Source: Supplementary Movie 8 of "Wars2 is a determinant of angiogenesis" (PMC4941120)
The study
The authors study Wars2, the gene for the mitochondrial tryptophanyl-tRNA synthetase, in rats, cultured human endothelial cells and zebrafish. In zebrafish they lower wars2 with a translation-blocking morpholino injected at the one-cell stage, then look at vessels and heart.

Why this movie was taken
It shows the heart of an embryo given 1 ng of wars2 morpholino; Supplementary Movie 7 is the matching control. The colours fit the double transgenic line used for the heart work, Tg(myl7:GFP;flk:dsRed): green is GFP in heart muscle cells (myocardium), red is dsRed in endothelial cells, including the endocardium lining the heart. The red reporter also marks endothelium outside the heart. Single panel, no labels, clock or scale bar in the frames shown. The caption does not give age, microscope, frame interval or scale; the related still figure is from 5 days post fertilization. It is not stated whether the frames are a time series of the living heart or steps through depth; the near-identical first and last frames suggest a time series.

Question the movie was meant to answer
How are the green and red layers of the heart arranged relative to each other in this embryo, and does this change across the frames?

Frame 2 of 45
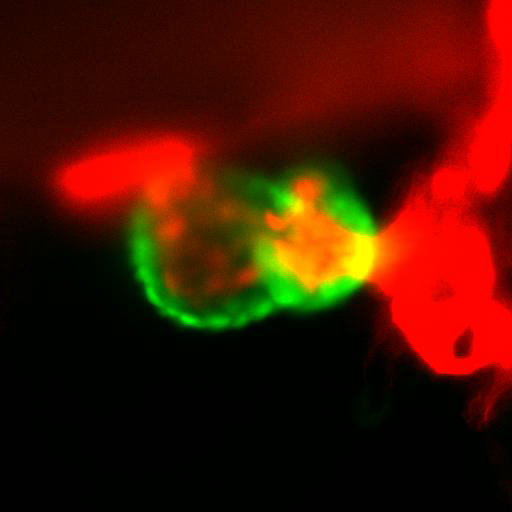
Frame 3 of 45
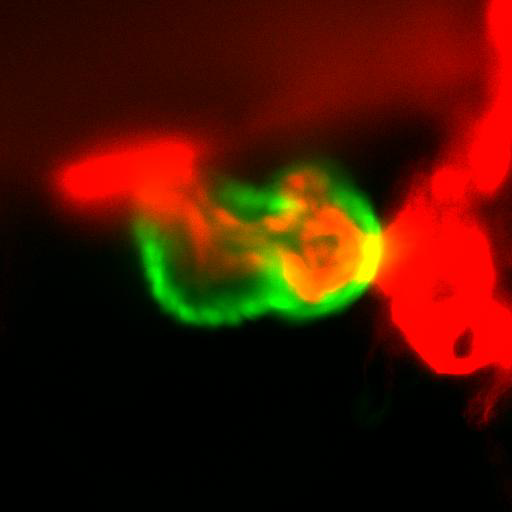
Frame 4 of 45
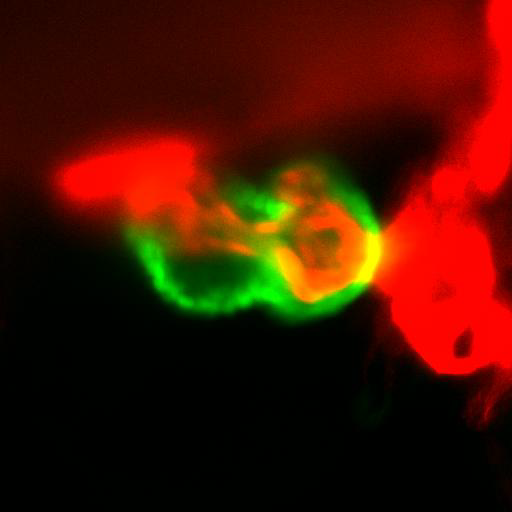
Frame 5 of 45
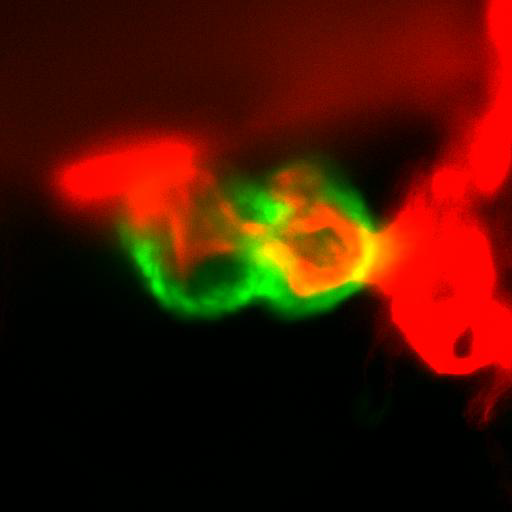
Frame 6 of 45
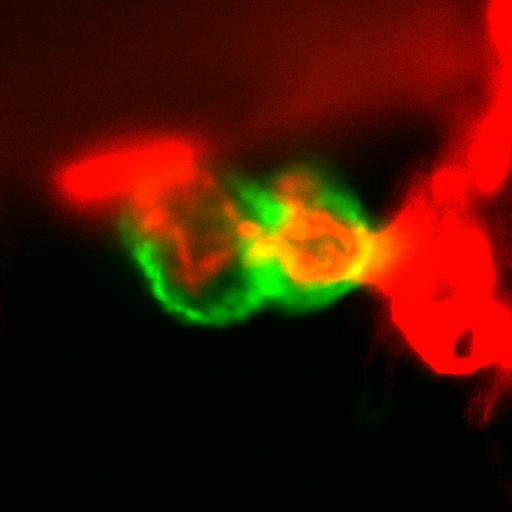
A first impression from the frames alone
The chambers may pass the same fluid back and forth, with little net forward flow. Seen: the atrial lumen opens only while the ventricle collapses (2-4, 18-20) and closes as the ventricle re-expands (5-7, 21-23). A dark passage through the canal is visible during ventricular systole. The atrium does not reopen during the long pause, although there is time for venous refilling, and the venous-side tissue and distal outflow vessel do not visibly pulsate. Inference: exchange of one volume across an open canal would produce this mirror-image filling. Known: backflow occurs in zebrafish before valves form. Venous filling aided by ventricular pull remains possible, no blood cells are resolved, and the bright vessels may be too saturated to show pulsation.

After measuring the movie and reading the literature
The two chambers simply take turns, as normal
The two heart chambers do fill and empty in turn, but a control heart does the same, and the first reader most likely swapped the chambers: the one called a collapsing ventricle looks like the atrium pushing its contents into the ventricle.

Flow itself cannot be tested here: no blood cell or tracer is visible. What can be tested is whether the chambers' movements imply that one volume of fluid is merely passed back and forth.

The alternation is real. In 3 of 3 beats of this one morphant the left red sac shrinks as the right red area grows, and then both reverse (9846 to 5912 px against a rise to 8886 px in the first beat; r=-0.85). The frames form a true time series.

It is also ordinary. The control heart shows the same alternation in 8 of 8 beats, so alternation alone says nothing about lost forward flow.

The main problem is which chamber is which. In the authors' labelled morphant sections the thin-walled chamber with the detached lining is the atrium; the brighter one beside a red outflow is the ventricle. In both movies the thin, dim wall is on the left. In the control, brightening of the left chamber travels from its far end to the canal in 8 of 8 beats, and the red bulb on the right swells as the right chamber empties in 8 of 8. In the morphant the left chamber shrinks first and the right follows 0.20-0.21 cycle later, in 3 of 3 beats, before the pause; brightening of the right chamber runs away from the canal. Together these fit inflow at left, outflow at right. The reader's "ventricle" is most likely the atrium.

Some measurements do not help. The control lag is near half a cycle (0.41-0.43) and does not fix the order alone. The left-chamber wave is weak in the morphant. The outward-moving pulse of the right neck in the beat average did not hold per beat. The red barrier at the canal was inconsistent.

Two of the reader's supporting statements fail. The right chamber re-expands by 28-30% of its excursion in both full pauses, and the neck to the right-hand mass pulsates, though perhaps only by wall motion. Further out, saturation hides any pulse.

With names corrected, the passage seen at frames 2-4 is the canal open while the atrium contracts, and the mirror-image filling is the normal sequence described in zebrafish. Backflow in addition to forward flow is still possible: the source reports reduced or absent blood flow in many 1 ng embryos. Red-cell tracking at inlet, canal and outflow, in morphant and control, would settle it. As stated, the finding is most likely an ordinary heartbeat with its chambers misnamed.

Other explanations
(1) Exchange of one volume with little net flow, reader's labels: about 2%. For: mirror-image areas in 3 of 3 beats. Against: control shows it in 8 of 8 beats; morphant right chamber re-expands in each pause; points 1-5 of the best explanation.
(2) Reader's labels right, with normal flow or reversed conduction: about 7%. For: the left rod resembles an outflow bulb. Against: points 1-5.
(3) Labels corrected, with real ventricle-to-atrium backflow added to forward flow: compatible with the best explanation, perhaps 25-30% to a meaningful degree; untested. For: left sac refills as the right empties; Fig. 3c shows many 1 ng embryos with decreased or no flow. Against: canal green rises from 105 to 181 over frames 3-6, consistent with narrowing. Unhelpful: the red barrier measure was low at frames 7-12, which taken literally would mean an open canal then. Venous filling would give the same shapes.
(4) Artefact (splice, repeat, drift, depth scan): under 1%; similar but non-identical beats.

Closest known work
Nearest: PMC3751826 (passages opened): in zebrafish, atrial contraction drives forward flow, ventricular contraction follows, and canal reversal falls by 110-120 hpf when valve and bulbus are present. Same: order of beating and alternation. Differs: flow was modelled and measured, no wars2.
PMC2773122 (passages opened): reversing canal flow strongest on days 2-3; early and atrial filling of the ventricle.
PMC4941120 (source, opened): reduced output and blood flow, no exchange.
PMC7912383 (passages opened): general chamber differences.
Left as new: nothing of substance; only that this morphant keeps the normal chamber order.

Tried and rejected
Red barrier across the canal: inconsistent. Outward-travelling neck peak: seen in the beat average, failed per beat, dropped. Control left outline area: noisy, replaced by green brightness, which failed in 2 of 8 beats for the lag. Red-mass area in the morphant: saturated. Left rod area 4311-4825 px: may be blur from the sac, not used. Heart rates not compared because frame rate is unknown. Searches found nothing closer.

